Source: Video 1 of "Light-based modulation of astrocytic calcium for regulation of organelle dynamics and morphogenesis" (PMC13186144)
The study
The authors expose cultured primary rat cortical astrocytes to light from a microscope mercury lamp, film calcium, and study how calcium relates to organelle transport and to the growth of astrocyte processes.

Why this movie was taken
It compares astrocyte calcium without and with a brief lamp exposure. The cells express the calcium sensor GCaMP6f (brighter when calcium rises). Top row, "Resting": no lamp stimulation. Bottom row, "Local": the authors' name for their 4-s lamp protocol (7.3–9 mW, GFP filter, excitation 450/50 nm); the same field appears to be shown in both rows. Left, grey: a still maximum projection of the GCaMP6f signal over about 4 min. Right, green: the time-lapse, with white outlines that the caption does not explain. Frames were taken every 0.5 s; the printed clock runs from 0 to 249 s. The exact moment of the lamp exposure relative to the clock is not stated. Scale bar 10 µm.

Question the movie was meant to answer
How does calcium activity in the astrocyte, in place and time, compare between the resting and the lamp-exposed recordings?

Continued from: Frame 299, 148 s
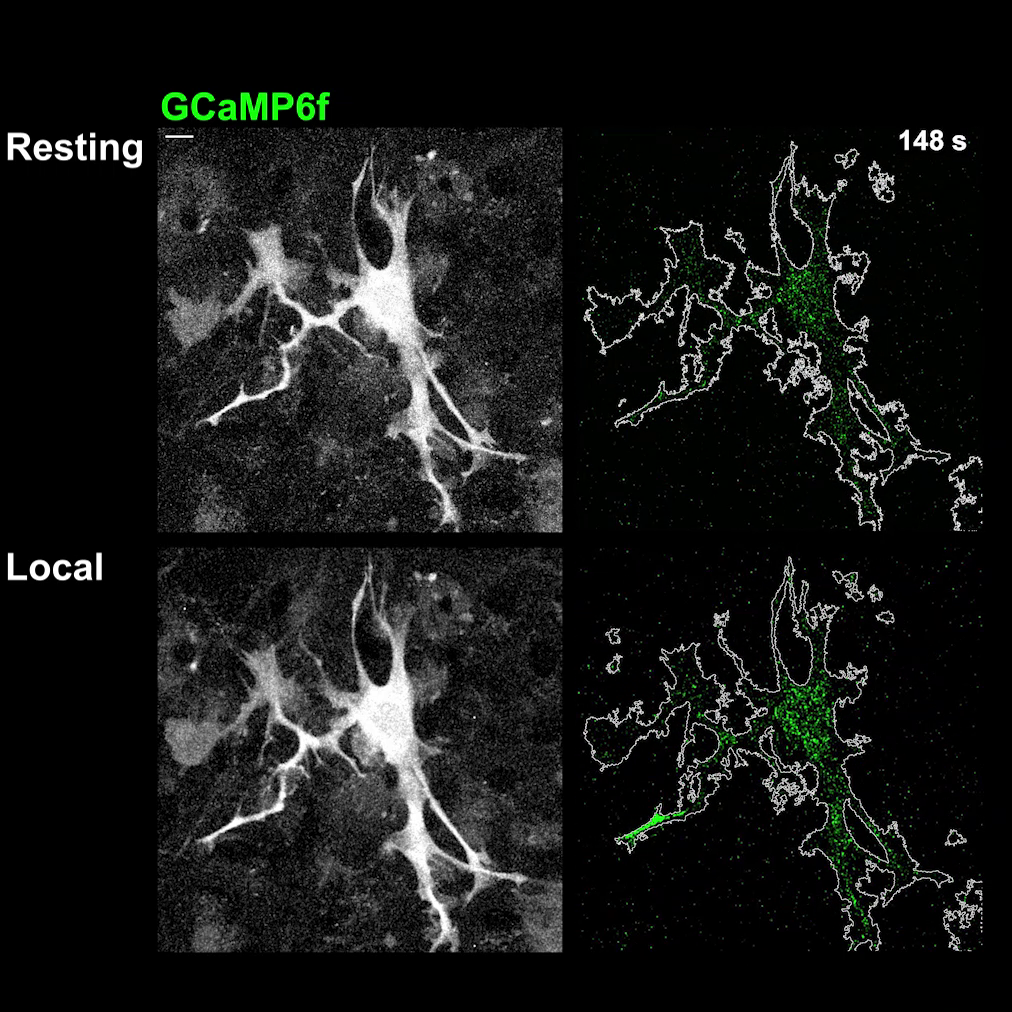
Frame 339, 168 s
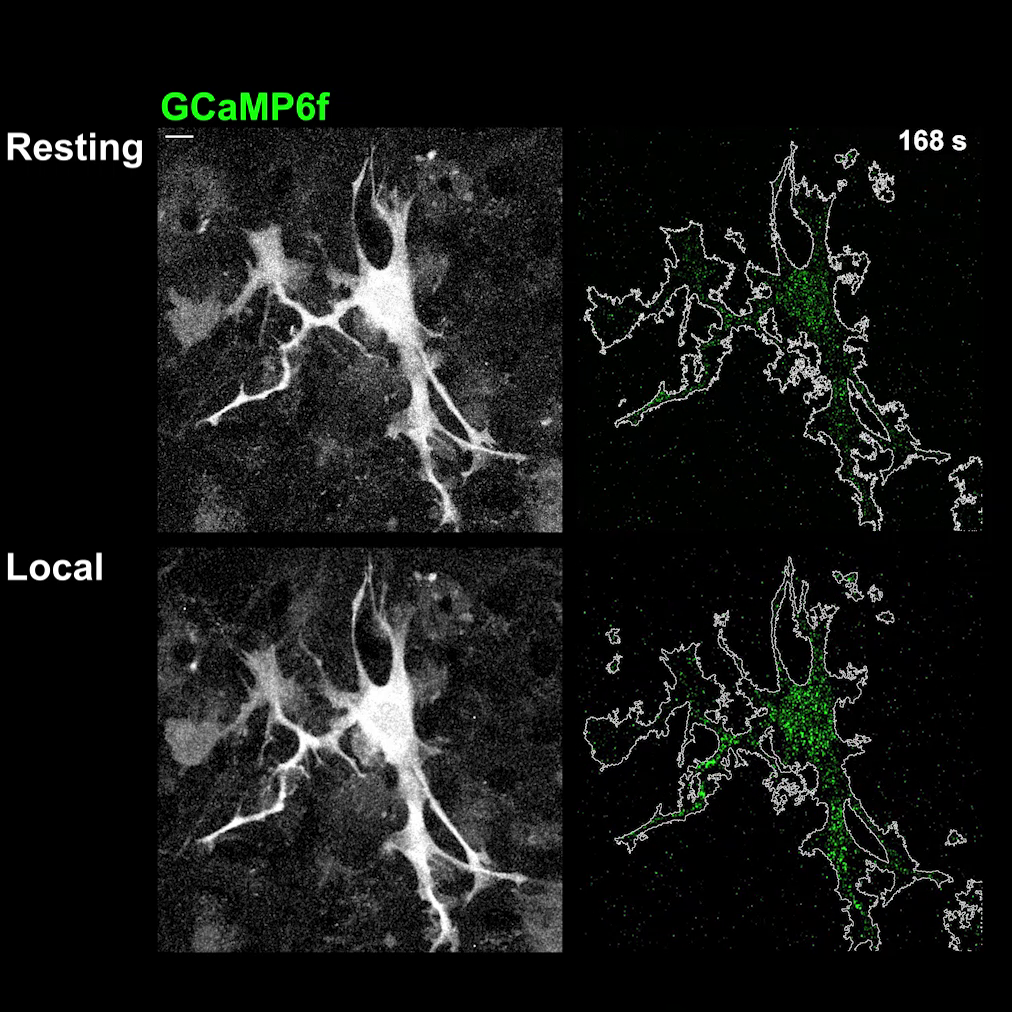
The lamp-exposed astrocyte clears its outer side-branch event and then sustains a long one in the inner half of the same branch. The intense GCaMP6f signal of 148 s is largely gone by 151 s, with a small re-rise at 152–153 s. The stem just beyond the branch point then climbs slowly from about 157 s and is brightest at 163–164 s. A compact hotspot, about 7 µm long, flares in the outer stretch at 163 s and is gone by 164 s, while the bend lights from 164 s and is still bright with the stem at 168 s.

Three parts of one branch thus follow different courses: about ten seconds in the stem, one second in the outer stretch, several seconds at the bend. The slow stem event suggests calcium supply nearly balancing pumping, perhaps from entry or a steady IP3 source, whereas the outer flash fits a brief burst of release. The main process and the soma stay steady.

The resting cell is active too: its side branch fires across the bend at 159–161 s over nearly 30 µm, its cross-branch and offshoot at 163 s, and its outer side branch at 167 s. At this stage the number of events is similar in the two recordings.

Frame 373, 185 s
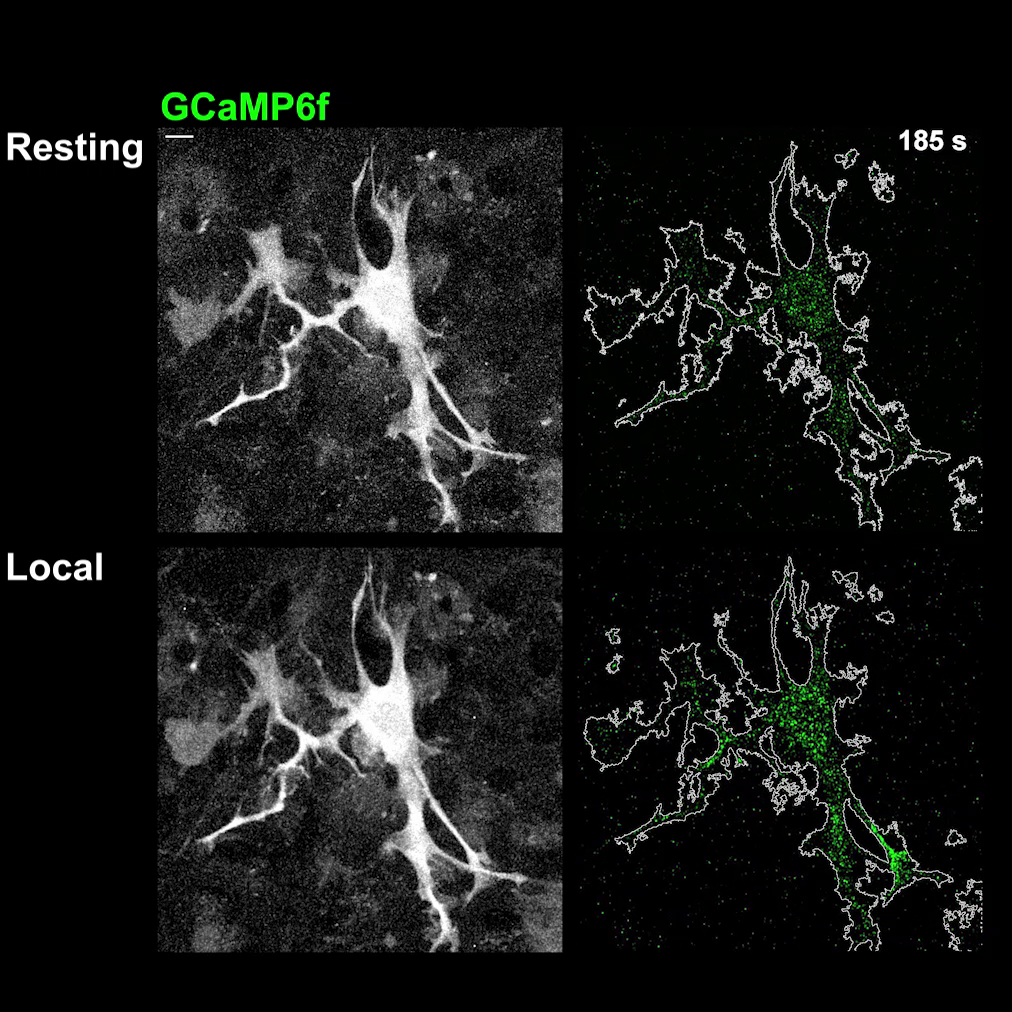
The lamp-exposed astrocyte lets its side branch recover, fires it again briefly, and then produces a strong event in the neighbouring lower branch. The bend clears by about 170 s and the stem by 171 s. The stem rises modestly again from 176 s; at 178 s the bend jumps within half a second, with a weaker flash in the outer stretch at 179 s, so the branch's parts can also be active together, spreading outward this time. They are probably coupled loosely, through diffusing calcium or IP3, rather than fully isolated. The outer flash is over by 182 s while the inner part declines slowly.

At 185 s GCaMP6f leaps from baseline to one of its highest levels in the neighbouring branch's swelling within half a second, over roughly 20 µm with the adjoining shaft. This fast rise fits regenerative release at a recurrent site, with possible membrane entry. The stem is raised again, but the soma stays steady.

The resting cell fires its outer side branch at 170–171 s and again at 183–184 s, so this site keeps re-igniting without the lamp; its events remain weaker and confined to one branch.

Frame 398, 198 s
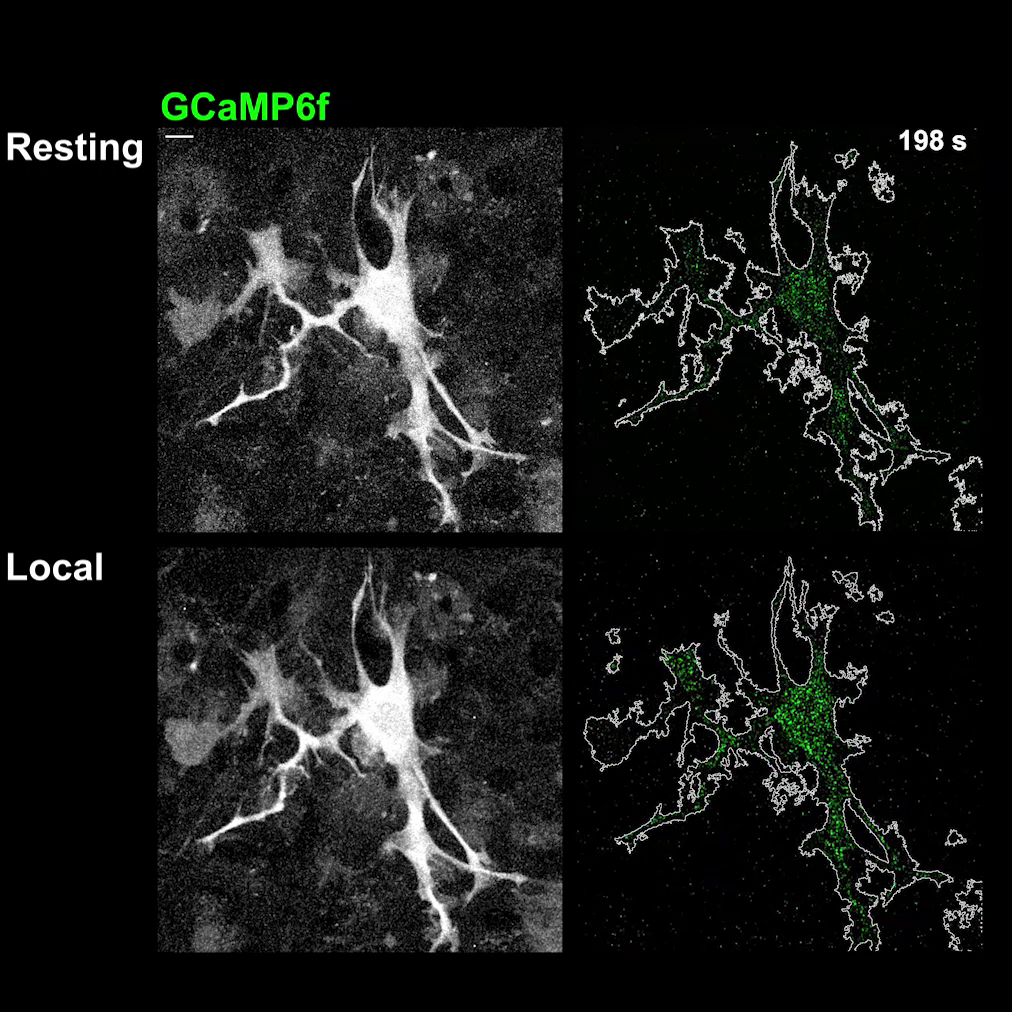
The lamp-exposed astrocyte rapidly clears the strong event in its neighbouring lower branch, rests for about 10 s, and then activates the broad process beyond the branch point. GCaMP6f in the swelling and shaft falls from intense at 185 s to near its usual low level by 187 s. Calcium supply there probably stopped almost at once, letting pumps, buffers and diffusion restore the thin branch. The inner side branch declines over the next few seconds.

At 198 s the outer part of the broad process brightens, having been low at 196 s. It rose here at 17 and 71 s, and weakly at 117 and 129 s, so this is probably another recurrent initiation site. The soma stays steady, consistent with independently controlled branches.

The resting cell is active during this rest. A short stretch near the tip of its thin upper process is raised at 193–196 s, the same place the lamp-exposed cell used at 28 and 80 s, and its side-branch bend rises weakly at 191 and again at 198 s. The middle of its main process has also drifted upward since about 150 s without any event, probably a slow baseline change or focus shift rather than release.

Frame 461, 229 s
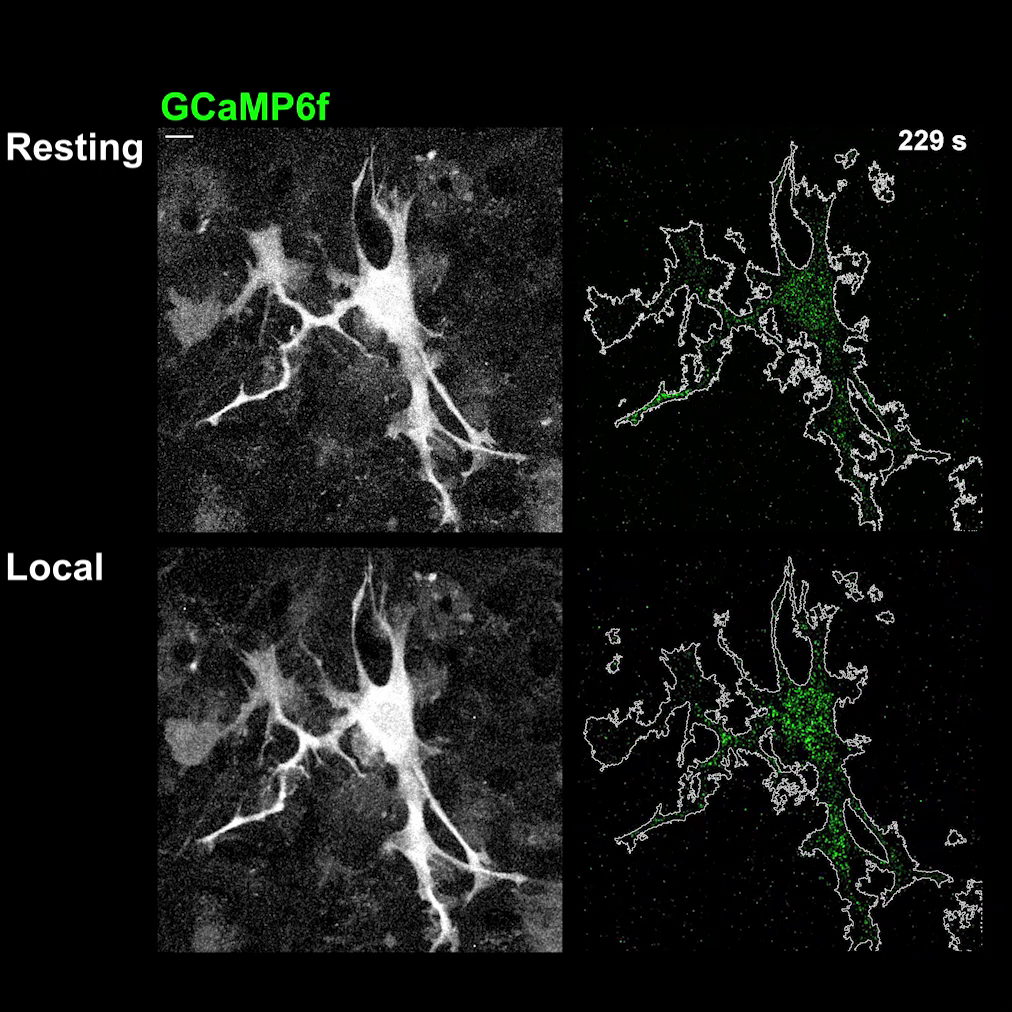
The resting astrocyte is now the busier of the two, firing its outer side branch again at 229 s while the lamp-exposed cell goes through another lull. In the resting cell, GCaMP6f has flared at the side-branch bend at 198 and 201 s, across bend and outer stretch at 205–206 s, in the thin offshoot at 209 s, and in the lower swelling and outer side branch together at 221–223 s. At 229 s the outer 20–25 µm of the side branch lights within half a second, without the soma. These sites therefore have a calcium source that recovers and re-ignites every few seconds without the lamp.

The lamp-exposed cell's broad-process signal spreads from the outer part inward over about half a second at 198 s, repeating its path at 17 s, and is gone by 200 s. The swelling of its neighbouring lower branch fires strongly at 201 s, within half a second, and decays over the next 3 s. After that no clear event follows up to 229 s. Its soma stays brighter than the resting one even in this lull, again pointing to a raised baseline or an imaging difference rather than summed branch events.

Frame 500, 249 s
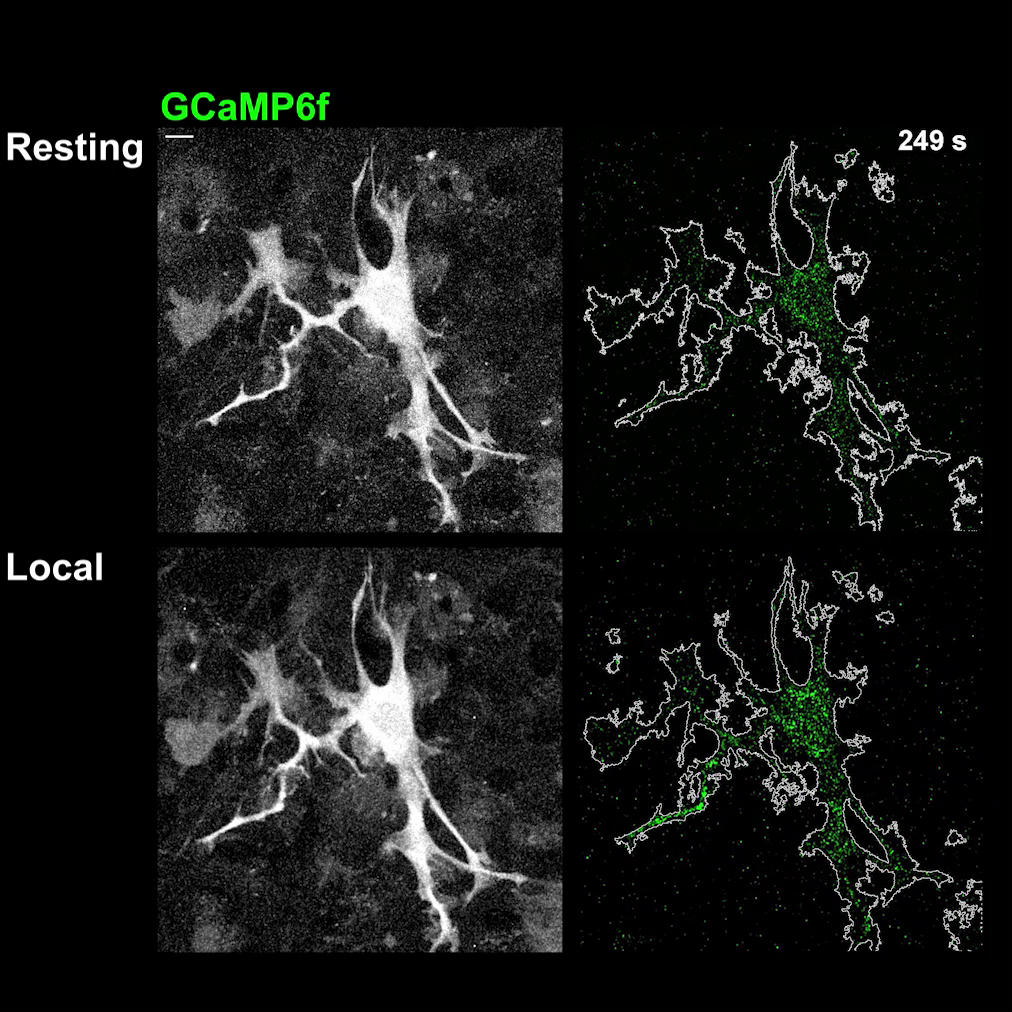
The lamp-exposed astrocyte ends the recording by firing its lower swelling, then its side branch twice in opposite parts. GCaMP6f in the swelling leaps within half a second at 231 s to one of its highest levels and is mostly cleared by 234 s. The branch point flares at 234 s, the outer side branch at 234–235 s and the bend at 236 s, all fading by about 240 s. A compact outer hotspot then appears at 245 s, the bend joins within half a second to a second, and by 249 s weaker signal reaches the inner stretch, over roughly 40 µm. This outer-first order suggests fast inward regenerative release, probably through IP3 receptors, although separate ignition is possible.

The resting cell's event fades by 230 s, but its outer stretch and bend fire together at 231–232 s and the outer stretch again at 237–238 s, after which it is quiet. Across the movie, both recordings show local branch events at shared sites without soma-wide surges. The lamp-exposed events are generally larger and longer, and were far more numerous in the first 100 s or so; after that the counts are similar. One cell, with the exposure time unknown, fits a temporary boost in excitability but cannot establish the cause.

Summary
This cultured astrocyte handles calcium largely branch by branch: a process raises calcium locally, and pumps and buffers then clear it, usually within seconds. The source is not shown here; IP3-receptor release from the ER, membrane entry or both could supply it. A companion movie of the same study, from other cells, shows lamp-evoked activity in control astrocytes and almost none in astrocytes without IP3 receptors, which favours IP3-receptor release.

The resting recording is not quiet. Its side branch fired about 20 times, scattered through the movie; the far main process fired at 5, 10, 50–52 and 56 s, the lower swelling at 56, 61, 132 and 222 s, the thin offshoot at 3, 163 and 209 s, and the upper process at 193–196 s. The lamp-exposed recording is front-loaded: large main-process events at 9–17, 29–35 and 63–73 s (with a last small one at 80 s), an inward wave of about 16 µm/s in the neighbouring branch at 13–15 s, and an outer side branch firing every 4–9 s from 18 to 109 s. Later it fired at intervals, mainly in the side branch and lower swelling (142, 148, 163–168, 178, 185, 201, 231 and 245–249 s). The soma was brighter throughout than at rest, but did not surge in either recording.

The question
In place, both recordings show process-confined events at largely the same sites, including the far main process, swelling, side branch, offshoot and upper process; only the broad process and branch point fired clearly in the lamp-exposed one alone. In time, counting clear rises in twelve stretches with one threshold for both, the lamp-exposed cell had about 39 in the first 100 s against 13 at rest, but about 21 against 16 in the last 150 s. Its events were also longer (about 2 s against 1 s) and larger, and only its main process showed events spreading over 30–40 µm into the middle. So the movie fits a local-activity boost that fades over roughly 100 s. The lamp-exposed recording is already brighter at 0 s, so without the exposure time, onset and cause cannot be assigned, and one cell in one pair of recordings cannot exclude spontaneous variation.

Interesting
1. The same sites re-ignite with or without the lamp, sometimes at regular intervals (main process about 3.5 s, outer side branch about 8 s). They may hold clustered ER release sites, mitochondria or entry channels, paced by recovery of release sites. I am confident of the recurrence, unsure of the cause. Test: label ER and mitochondria, map origins over repeated recordings, then block IP3 receptors or remove external calcium.

2. The lamp-exposed soma stays about twice as bright as at rest, while the outer side branch's level between events falls by more than half, toward the resting level. The broad process has no higher baseline, so a uniform gain change does not explain the difference; focus could. Resting calcium is reported to shape astrocyte transients [PMC8533159], so a raised local baseline could underlie the early excitability. I am confident of the brightness, less of the calcium; in the companion movie's control cell the locally stimulated soma was not brighter. Test: a ratiometric sensor, imaged before and after a time-stamped exposure, with a sham control.

3. One branch can fire from either end: the lower branch inward at 13–15 s, outward at 19 s. Side-branch segments also fire apart (148 s) or together (178–179, 245–249 s), and none of these waves visibly invades the soma. Coupling may depend on geometry, store refilling or refractoriness. I am moderately confident. Test: faster kymographs, with local IP3 uncaging at varied intervals and positions.

